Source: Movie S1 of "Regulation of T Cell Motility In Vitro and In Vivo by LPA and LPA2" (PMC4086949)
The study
The authors ask how the lipid lysophosphatidic acid (LPA) and one of its receptors, LPA2, affect movement of naïve mouse CD4+ T cells, using culture assays and cell transfer into mice.

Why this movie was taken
It compares two T cell populations in the same living tissue. Wild-type CD4+ T cells (CFSE, green) and lpa2−/− CD4+ T cells lacking the receptor (CMTMR, red) were mixed 1:1 and injected with Texas Red dextran, which marks blood in vessels, into an anaesthetised wild-type mouse just before imaging. CMTMR and Texas Red were collected through the same red filter, so red can be cells or vessel contents. Two-photon imaging of the surgically exposed popliteal lymph node, at high endothelial venules (vessels where lymphocytes enter the node). Single panel; no labels, clock or scale bar in the frames seen. Methods: 2 µm steps to 50 µm depth, every 45 s. The caption says the first 31 min are shown; 120 frames does not fit 45 s spacing, so the frame interval is uncertain.

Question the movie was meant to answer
How do the green and red T cells behave in and around the vessels over time, and do they differ?

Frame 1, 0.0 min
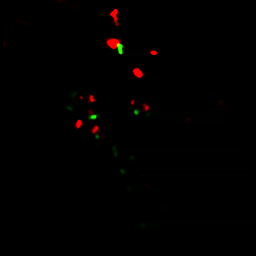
Naïve CD4+ T cells are being filmed as they leave the blood to search a lymph node. They normally roll on the high endothelial venule wall through L-selectin, are triggered by CCL21 acting on CCR7, arrest through the integrin LFA-1, then cross the endothelium and crawl along stromal fibres. In other work, the endothelium and stromal cells make LPA through autotaxin, and LPA promotes T cell motility and transit across the wall. Putting wild-type and lpa2−/− cells in the same node asks whether the T cell's own LPA2 contributes, since both meet the same vessels and chemokines.

Both populations are already in the node, with compact CFSE-labelled wild-type cells intermingled with CMTMR/Texas Red-positive bodies, most of which are probably lpa2−/− cells. Their loose files and clusters suggest lodging along venules, but no continuous dextran-filled lumen outlines the wall, so I cannot tell adherent cells from those that have crossed. One wild-type cell is elongated, as a polarised crawling cell would be, against a body large enough to be several lpa2−/− cells or a dextran-loaded phagocyte. The dimmer cells may simply lie deeper. One frame shows position and shape; any difference in motility must come from displacement over time.

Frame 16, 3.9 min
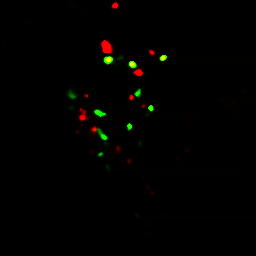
Wild-type T cells are still accumulating at this site, and one of them already crawls. Several bright, round CFSE-labelled cells appear abruptly and most stay close to where they were first seen, as expected for cells captured from flow and arrested on the endothelium. With no outlined lumen, arrival from another depth remains possible. The exception appears against the second-largest red body and travels about three cell diameters in two minutes, past a smaller red body, before it stops. The field barely shifts meanwhile, so this is active movement, and holding still is not the only behaviour of newcomers. The cells' transient overlap with red signal is probably CFSE bleed-through at high brightness, not a second identity.

Another newcomer settles beside a wild-type cell in the left-hand cluster, and the pair shifts from rounded to elongated, suggesting that actin-driven polarisation follows arrest. Crossing the wall is not resolved.

The largest CMTMR/Texas Red-positive bodies stay nearly in place while changing outline, which fits cell clusters or phagocytes better than crawling single cells. A smaller red-channel body, perhaps an lpa2−/− cell, separates from the topmost one and travels toward the largest, so some red objects do move. The bright newcomers are mainly wild-type, but these few events cannot establish a receptor-dependent difference in capture or motility.

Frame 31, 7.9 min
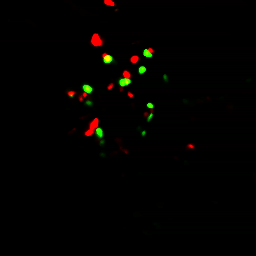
T cells of both labels are now arriving, and those already here divide into cells that hold and cells that crawl. Two bright wild-type cells appear abruptly, one in the central file and one at the left cluster, and then barely move, consistent with integrin arrest. The earlier bright arrival below the largest red-channel body also holds its place while it elongates and rounds up again, so its actin cortex is active without net travel.

In contrast, one wild-type cell pulls away from the left-hand pair and travels to the central file, about five cell diameters in two minutes, where it touches another wild-type cell. This persistent movement looks like crawling, on the endothelium or beyond it. The rightmost wild-type cell, which had paused after its earlier run, sets off again in a new direction and covers about three cell diameters as it dims, perhaps moving deeper.

Compact red-channel bodies, probably lpa2−/− cells, also appear late. One moves nearly two cell diameters toward the file, while another creeps slowly. This weakens my impression that newcomers are mainly wild-type. Two red bodies near the lower left pair become one elongated mass, probably by contact. No clear genotype difference in motility is visible yet.

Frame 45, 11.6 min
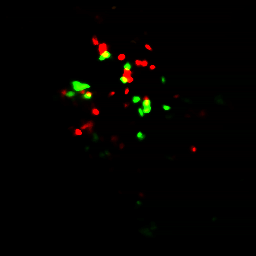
T cells of both labels are packing into local clusters along the files, and some large red-channel bodies are resolving into separate parts. The lower-left mass stretches and then separates into two compact bodies with a dimmer remnant between them. The upper-left mass lengthens against its wild-type neighbour and later separates into a small body and a larger one. This strengthens the reading that they are groups of lpa2−/− cells rather than phagocytes.

Additional wild-type cells join the left cluster and the right-central group, probably by capture followed by crawling, though arrival from another depth would look the same.

In the upper right, one wild-type cell elongates, slips over or under a red-channel body and probably continues to the central file, while a neighbouring red body barely moves. The overlap clears as they part, so my earlier bleed-through explanation was too narrow: overlapping cells also contribute. The wild-type cell beside the lower-left mass dims, perhaps moving deeper. Both populations contain mobile and stationary cells, so no LPA2-dependent difference is evident.

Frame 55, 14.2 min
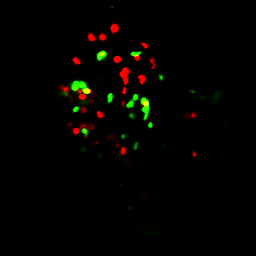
T cells of both genotypes are leaving tight clusters and crawling apart, while fresh cells still lodge. The upper-left red mass pulls away from its stationary wild-type neighbour, loosens and spreads into at least three rounded bodies, the largest travelling farthest. This is the strongest evidence so far that such masses are groups of motile lpa2−/− cells.

In the central file, one wild-type cell slides past the compact red group, elongates and departs sideways; another shifts off the group, dims and disappears, probably moving deeper. The red group itself only changes outline, perhaps still held by adhesion. Red bodies do move elsewhere: one from just above the left cluster probably brightens and travels away from it.

New wild-type cells appear below the left cluster and beside a red body in the upper right, then stay close by, as after integrin arrest. A red body also lodges at the lower centre. Arrest and crawling therefore occur without T cell LPA2, though these few tracks cannot exclude a difference in speed or persistence.

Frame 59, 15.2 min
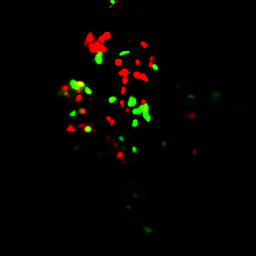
T cells of both genotypes are regrouping, partly by crawling and partly through abrupt arrivals. In the upper left, a large CMTMR/Texas Red-positive body appears against the stationary wild-type cell as the topmost one vanishes. It could be a relocated cell or newly captured cells; the jump is too sudden for ordinary crawling. Neighbouring red bodies then stretch or move toward it, and the one that had left the left cluster probably continues into it, rebuilding a mass, so the dispersal I described earlier was temporary. Shared adhesive sites could explain this, but direct adhesion between the cells is not shown.

Crawling continues in both populations. The upper-right wild-type cell slides, elongated, off its red partner, so its arrest was brief, while another wild-type cell brightens and reaches a red body nearby. A red body that had split from the lower-left mass and then held still elongates, sets off and meets a second one, consistent with lpa2−/− motility after a pause. In the right-central group, a dim wild-type cell brightens and joins, probably rising from deeper tissue. Over the movie so far, tracked wild-type cells have typically been displaced about one cell diameter in two minutes and red-channel bodies less than half that. This may reflect LPA2, but some red bodies may not be T cells.

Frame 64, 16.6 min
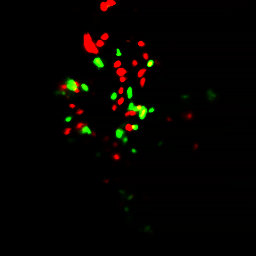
T cells of both genotypes are still lodging while clusters come apart into separately moving cells. A red-channel body appears abruptly beside a wild-type cell below the right-central group, a wild-type cell follows close by, and both stay, consistent with integrin arrest. Two large red bodies also lodge in turn at the topmost site.

Crawling probably drives the rearrangements. In the right-central group, a wild-type cell stretches into another, then a gap opens between them; a smaller wild-type cell leaves the far side. In the upper right, the joined red bodies separate into two elongated cells. One red body of the pair that had just met travels up toward the base of the central file, so lpa2−/− cells still polarise and migrate. The upper-left mass releases two rounded bodies, lengthens and retracts from its wild-type neighbour, so that regrouping was brief too.

The whole field shifts slightly together, so only movement relative to neighbours counts as motility. By that measure both populations contain movers here, and this short interval neither adds to nor removes the earlier tendency of red bodies to travel less.

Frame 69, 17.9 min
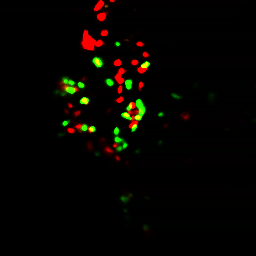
T cells of both genotypes are gathering at shared sites and shuffling within them, while a few crawl away. In the right-central group, wild-type cells separate, then one side lengthens into an arc around several red-channel bodies, giving a mixed ring by the end. The ring may be cells lodged around a venule wall, but the red centre could be lpa2−/− cells or dextran, so this is a guess.

Several bright CFSE bodies resolve into separate cells: in the left cluster, in the lower-left pair, and below the ring, where one body stretches and splits. Division is very unlikely in naïve T cells at this speed, so these were overlapping cells, and some that I called single wild-type cells were probably groups. Clustering is therefore not peculiar to lpa2−/− cells.

A wild-type cell below the left cluster and a red body at the topmost site appear abruptly and stay, consistent with arrest. Small wild-type cells travel steadily away from the ring and up past the central file, both shrinking from view, perhaps going deeper. The red bodies of the central file mostly press together, but this short interval cannot establish a genotype difference.

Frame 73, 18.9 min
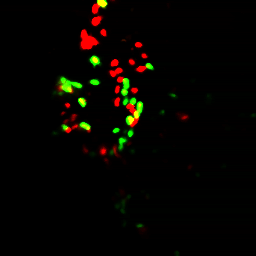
T cells of both genotypes are crawling out of the mixed ring and exchanging neighbours. The wild-type arc splits into a rounded cell and an elongated one, while a small wild-type cell leaves its red partner. Another, below the ring, stretches before detaching, as if its trailing end were still held by adhesion. The red centre now looks like a chain of cell-sized bodies, probably lpa2−/− cells, which weakens my suggestion that the ring outlined a venule wall.

A wild-type cell left of the central file elongates and travels away persistently. The central red group separates, and a red body on its far side lengthens, advances and becomes more compact, consistent with lpa2−/− crawling. Wild-type cells meanwhile come together in the left cluster and lower-left pair.

A bright CFSE-labelled body overlapping red signal appears abruptly at the topmost site and stays close, as after arrest. The small wild-type cell above the central file disappears, probably moving deeper. Both populations remain motile, with no clear genotype difference.

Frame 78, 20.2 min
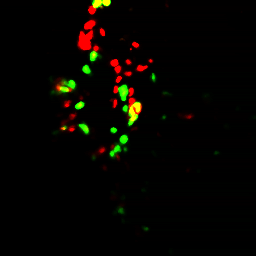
T cells are compacting into mixed groups where they hold, while several wild-type cells crawl steadily between sites. The wild-type cell that left the central file lengthens and keeps going past the left cluster, ending near the wild-type cell below the upper-left mass. Below the mixed ring, wild-type cells advance away from it until a pair sits among dim red bodies, and in the upper right another slips off its red partner and narrows. Such stepwise displacement fits polarised crawling.

In the central file, stacked wild-type cells join into one long body that then shortens, and the ring draws in as wild-type and red signals overlap, probably cells piling up in depth. Another bright CFSE-labelled body with red overlap appears abruptly at the topmost site and stays, as after arrest.

The upper-left red mass mostly reshapes, but a small red body in the upper right shifts position and one separates within the central file. Although the clearest travellers here are wild-type, so few tracks cannot establish an LPA2 effect.

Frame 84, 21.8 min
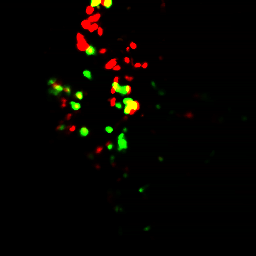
T cells of both genotypes keep crawling between clusters while others pile up more tightly. A lobe of the upper-left red mass moves up to the red bodies above, leaving a tapered remnant, so probably one lpa2−/− cell has changed groups. The wild-type cell below crosses a small red body and reaches the mass as that body moves off the other way; such independent paths argue against either cell drifting passively.

A wild-type cell trailing from the mixed ring detaches, shrinks and travels toward the group below, where wild-type cells press into one long body. The ring itself closes into a compact overlapping mass, further weakening the idea that it outlined a vessel wall. In the central file, stacked wild-type cells swing sideways to bridge two red bodies.

Beside the left cluster, a bright CFSE-labelled cell appears abruptly and holds, consistent with arrest. An elongated red body in the upper right separates into two rounded ones. lpa2−/− cells thus remain mobile; no genotype difference in speed is evident.

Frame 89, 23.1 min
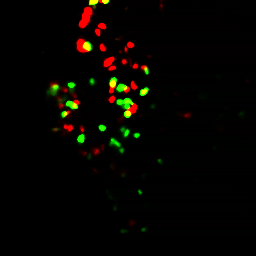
Wild-type T cells are breaking out of the tight groups by polarised crawling, while lpa2−/− cells mostly reshape and regroup. In the mixed ring, a wild-type cell extends an arm away from the pile, detaches as an elongated body and keeps travelling; the mass left behind opens into distinct wild-type and red-channel bodies, so the compaction was temporary. Below it, the long wild-type body stretches into thin bridges and then resolves into several cells, confirming a group, probably with trailing ends still adhering as they part.

Farther out, a dim wild-type cell brightens, elongates and reaches a red body in the upper right, probably rising from deeper tissue. Beside the left cluster, one wild-type cell lengthens and moves off, while another bright one appears abruptly below and stays.

The topmost red bodies draw into a column as a neighbouring body separates into two, and the upper-left mass retracts its tapered end. A smaller red body near the central file lengthens and shifts, so lpa2−/− cells still polarise. Wild-type departures dominate here, but dense red groups hide individual tracks.

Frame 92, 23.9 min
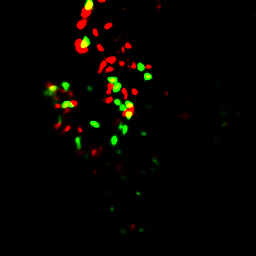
T cells of both genotypes are loosening from contacts and crawling, so last interval's contrast between departing wild-type cells and regrouping lpa2−/− cells has not lasted. In the upper right, a wild-type cell passes over or under a red body and emerges on its far side, rounded. The wild-type cell that had pulled out of the mixed ring advances steadily toward them, so its departure has become a persistent run. Such brief crossings suggest contacts made in passing rather than lasting adhesion.

Above the central file, the large red mass stretches, then separates into a compact body and a tapered one, probably an lpa2−/− cell with an adherent trailing end. Two red bodies right of the file also shift past their neighbours, one lengthening, and the topmost red column divides.

Below the mixed ring, a long wild-type body shortens early, probably by myosin-driven retraction of its rear, whereas two other wild-type cells elongate. A small wild-type cell released from that lower group moves on and dims, perhaps going deeper. Both populations polarise and move; relative speed remains unresolved.

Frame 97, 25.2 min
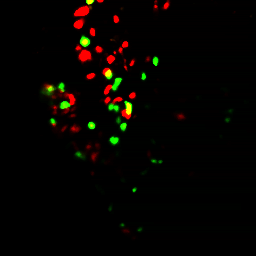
T cells of both genotypes are crawling out of contacts and past one another, with lpa2−/− cells among the clearest travellers. In the central file, an elongated lpa2−/− cell leaves its two red neighbours and advances steadily into open tissue. Another, right of the file, slides toward it and turns its long axis from along the file to across it, so these cells can polarise and steer without LPA2. The file's upper wild-type cell, meanwhile, stretches and comes to overlap a red body.

In the upper right, one wild-type cell elongates, rounds the red body beside it and keeps going outward, while its neighbour narrows and leaves in a different direction, so drift cannot explain both. The upper-left wild-type cell slips off the red mass and rounds up; the mass then sheds a small body, again fitting a group of cells.

Not all red signal behaves like T cells. Between the red bodies above the file, a thin thread with a small knot at its end shares the field's slow drift but holds its place in the tissue. It is probably dextran in a narrow vessel, or in the process of a resident cell. Near the top edge, a red body appears abruptly and stays, consistent with arrest or entry from outside the field. Pausing and migrating cells thus occur in both populations, with no clear genotype difference.

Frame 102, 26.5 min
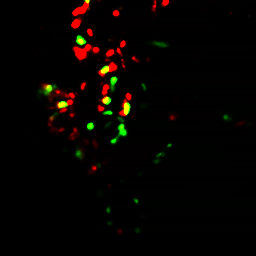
Both genotypes keep crawling while new cells still lodge, and wild-type cells make the clearest exchanges between groups. Below the mixed ring, one wild-type cell stretches a thin bridge toward its neighbour. The lower body then shrinks as the upper one becomes two-lobed, as if a cell pulled itself across while its rear stayed adherent; a wild-type cell coming down from the central file probably adds to the pile. Higher in the file, a joined wild-type pair separates, one rounding up over a red body and the other flattening.

The lpa2−/− cell that left the file keeps going toward the left cluster and turns its long axis, so it steers persistently without LPA2. Another red body, probably lpa2−/−, appears abruptly beside the file's upper wild-type cell and stays, consistent with arrest.

In the upper right, one wild-type cell moves outward, elongating and dimming; the other fades as it shifts, so both may be going deeper. No clear genotype difference emerges.

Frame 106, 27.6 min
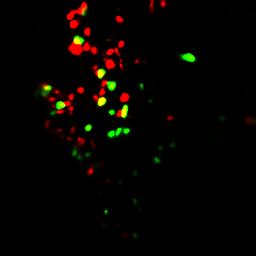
Wild-type T cells are mostly rounding up and separating from one another, while one makes the longest run of this interval. The upper-right wild-type cell keeps heading outward, brightening steadily and thickening into a broad front with a tapered rear, the shape of a polarised crawling cell. I suggested it was going deeper, but it is more likely rising into better view.

Below the mixed ring, the bridged wild-type group becomes Y-shaped, then resolves into three cells in a row, so the stretch across the bridge was only a brief contact. In the central file, a wild-type cell draws in its tail, probably by myosin contraction, and rounds up against a red body.

The upper-left wild-type cell returns to the red mass, which compacts as two smaller bodies separate from it. The lpa2−/− cell that had travelled from the file slows and rounds up, so its run was followed by a pause. One fast wild-type cell does not establish a genotype difference.

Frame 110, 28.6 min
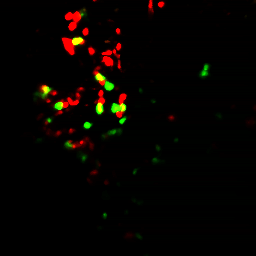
T cells of both genotypes are crawling persistently, and the clearest travellers are one of each. A red body, probably an lpa2−/− cell, leaves the central file, elongates and advances steadily toward the left cluster. It reaches the place where the earlier lpa2−/− traveller had paused as that cell moves on ahead. Following the same route suggests a shared track, such as the stromal fibres that guide T cells in other lymph nodes, though none is labelled here.

In the mixed ring, a small wild-type cell lengthens, crosses the gap and meets the wild-type cell there, while the red body above stretches down to touch it. Below, the row of three breaks up: one cell dims early, one moves up toward the ring and the other fades later, perhaps going deeper.

The upper-right wild-type cell continues its run but slows and veers to one side, covering about three more cell diameters in a minute. As it turns, its long axis swings and it becomes narrow-waisted and dimmer. It may be steering with a trailing rear or squeezing through a gap, though two overlapping cells are possible. Still no clear genotype difference.

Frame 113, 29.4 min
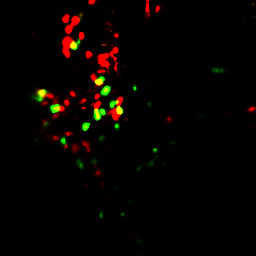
T cells of both genotypes are breaking short-lived contacts and exchanging neighbours, mostly by crawling. At the edge of the mixed ring, a wild-type body stretches with a tapered end toward the central file. It then separates into two: one cell stays against the ring's red bodies while the other meets the wild-type cell at the base of the file. Since one wild-type cell had just joined another there, this is better read as partners parting than as division.

Between the file and the left cluster, the lpa2−/− travellers had formed a bent chain. It breaks into separate, mostly compact bodies, one of which reaches the red neighbour of a left-cluster wild-type cell, so their shared route was not a lasting attachment.

Above the file, red bodies and the fixed red thread fill in abruptly to a branched mass with a gap inside it. The whole field shifts at the same time, so a change in the depth imaged probably brought more of it into view. Dextran in a vessel or resident cell fits this better than crawling T cells.

In the upper-left pair, the wild-type cell rounds up against the red mass and trails a thin tail, probably a uropod. The upper-right wild-type cell turns its long axis outward, dims and keeps advancing, about two cell diameters, so its run has not broken off. No clear genotype difference is evident.

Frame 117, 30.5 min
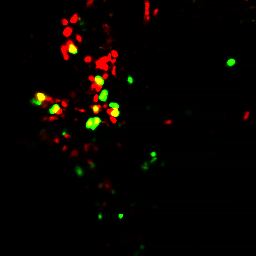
T cells of both genotypes are swapping partners by short crawls. At the base of the central file, a wild-type cell slides off its red partner as the wild-type cell below elongates toward it; they meet and compact into one two-lobed body. A smaller wild-type cell behind them moves over the vacated red body, so the contact passes from one cell to another.

An lpa2−/− cell between the file and the left cluster probably stretches, dims and advances up to the red bodies beneath the file's upper wild-type cell. This runs opposite to the earlier travellers, so any shared track would not impose one direction.

The upper-right wild-type cell abruptly rounds up and brightens, then keeps moving outward, as expected if it had squeezed through a gap or risen into focus; two overlapping cells now seem less likely. The upper-left wild-type cell loses its tail, consistent with uropod retraction, though a dim cell leaving would look similar. No genotype difference in motility is evident.

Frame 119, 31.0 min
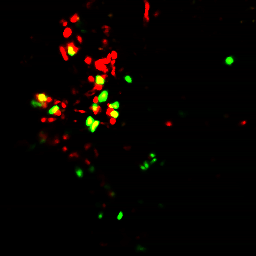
T cells of both genotypes keep reshaping and loosening contacts, with little net travel in the crowded groups. At the base of the central file, the two-lobed wild-type body opens into two elongated cells joined only along one side, confirming that their compaction was a brief contact rather than a merger. In the mixed ring, the upper wild-type cell reaches across its red neighbours as a gap opens below it. The upper-left red mass separates into a narrow body and one still overlapping the wild-type cell, again fitting grouped lpa2−/− cells. The branched red mass above the file, by contrast, stays put.

Cells in open tissue are easier to judge. The far-right red body, probably an lpa2−/− cell, makes the clearest move, about one cell diameter, while another isolated red body stays and rounds up. The upper-right wild-type cell elongates, then rounds up slightly back from its outward course, so its run has paused. Both genotypes thus alternate crawling and pausing to the end. Over the whole movie, tracked red bodies were displaced about half as far as wild-type cells, most clearly in the first half. That fits reduced lpa2−/− motility, but red includes dextran and the comparison comes from one node.

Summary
Naïve CD4+ T cells were entering a lymph node and redistributing within it. In other work, they are captured on high endothelial venules through L-selectin, CCR7 and LFA-1, then cross the wall and crawl along stroma, and LPA from nearby cells aids this.

At 0 min, few cells of either label lay in loose files. Abrupt arrivals that then held position, from 3.9 min on, fit arrest from flow, though drift in depth could contribute. By 15.2 min both populations were far denser, in local clusters. From 11.6 min clusters repeatedly opened and re-formed; a mixed wild-type and red-channel group opened into a ring (17.9 min), compacted (21.8 min) and loosened again (23.1 min). Meanwhile, cells of both labels polarised, crawled between groups and paused. One wild-type cell probably left the ring near 23 min and ran outward for most of the remaining movie. Bright CFSE area peaked near 21 min and was about a third lower by 29 min while red area kept growing, so some wild-type cells may have gone deeper. The field drifted about five cell diameters sideways over the movie, so only movement relative to the tissue indicates crawling.

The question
Wild-type and probable lpa2−/− cells both accumulated (0 versus 15.2 and 31.0 min), held position, clustered and crawled. Persistent lpa2−/− travel was clearest at 25.2–28.6 min; wild-type runs were clear at 3.9, 7.9, 20.2 and 26.5–30.5 min. LPA2 is therefore not absolutely required for local accumulation or motility.

The movie answers only partly, but it suggests a difference. After drift correction, tracked wild-type cells were typically displaced about 0.9 cell diameter in two minutes and red bodies about 0.5 (38 and 44 tracks of separate bodies). The gap was clear in the first 15 min and in the upper region, and was not established in the lower region or in the last 10 min. Reduced lpa2−/− motility would agree with other work, where T cells lacking LPA2 moved less inside nodes although LPA2 mattered little for entry (PMC4755752). Stationary dextran-filled structures could also lower the red value, and this is one node without a dye swap. No continuous dextran-filled lumen appears, so cells inside and outside venules cannot be separated. The greater number of red bodies late on does not show better lpa2−/− entry, because red includes dextran and CFSE bleed-through.

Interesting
1. A thin red thread above the central file held its place in the tissue from about 22 min and, at 28.6–29.4 min, filled in to a branched mass. It is probably dextran in a vessel or resident cell, so some large red masses may not be lpa2−/− cells. Moderate confidence; use a separate vessel label and a phagocyte marker, then repeat the tracking with dyes swapped.

2. Clusters of both genotypes open and re-form (11.6–31.0 min), suggesting shared entry or exit sites with brief contacts. In other work, T cells cross venule walls at hot spots and crawl in the channel around the endothelium for about 20 min (PMC9715433). The regrouping is fairly certain, its cause is not. Label endothelium and stroma, then compare clustering with LFA-1 or CCR7 blocked.

3. Some wild-type cells have red-overlapping cores with CFSE-only rims (21.8 and 26.5 min). An isolated wild-type cell showed red only in its brightest core (28.1 min), so bleed-through from very bright CFSE explains much of this, and I discounted it too readily at 11.6 min. Cell overlap or uptake of red material could also contribute. Image CFSE-only controls and inspect single optical planes.

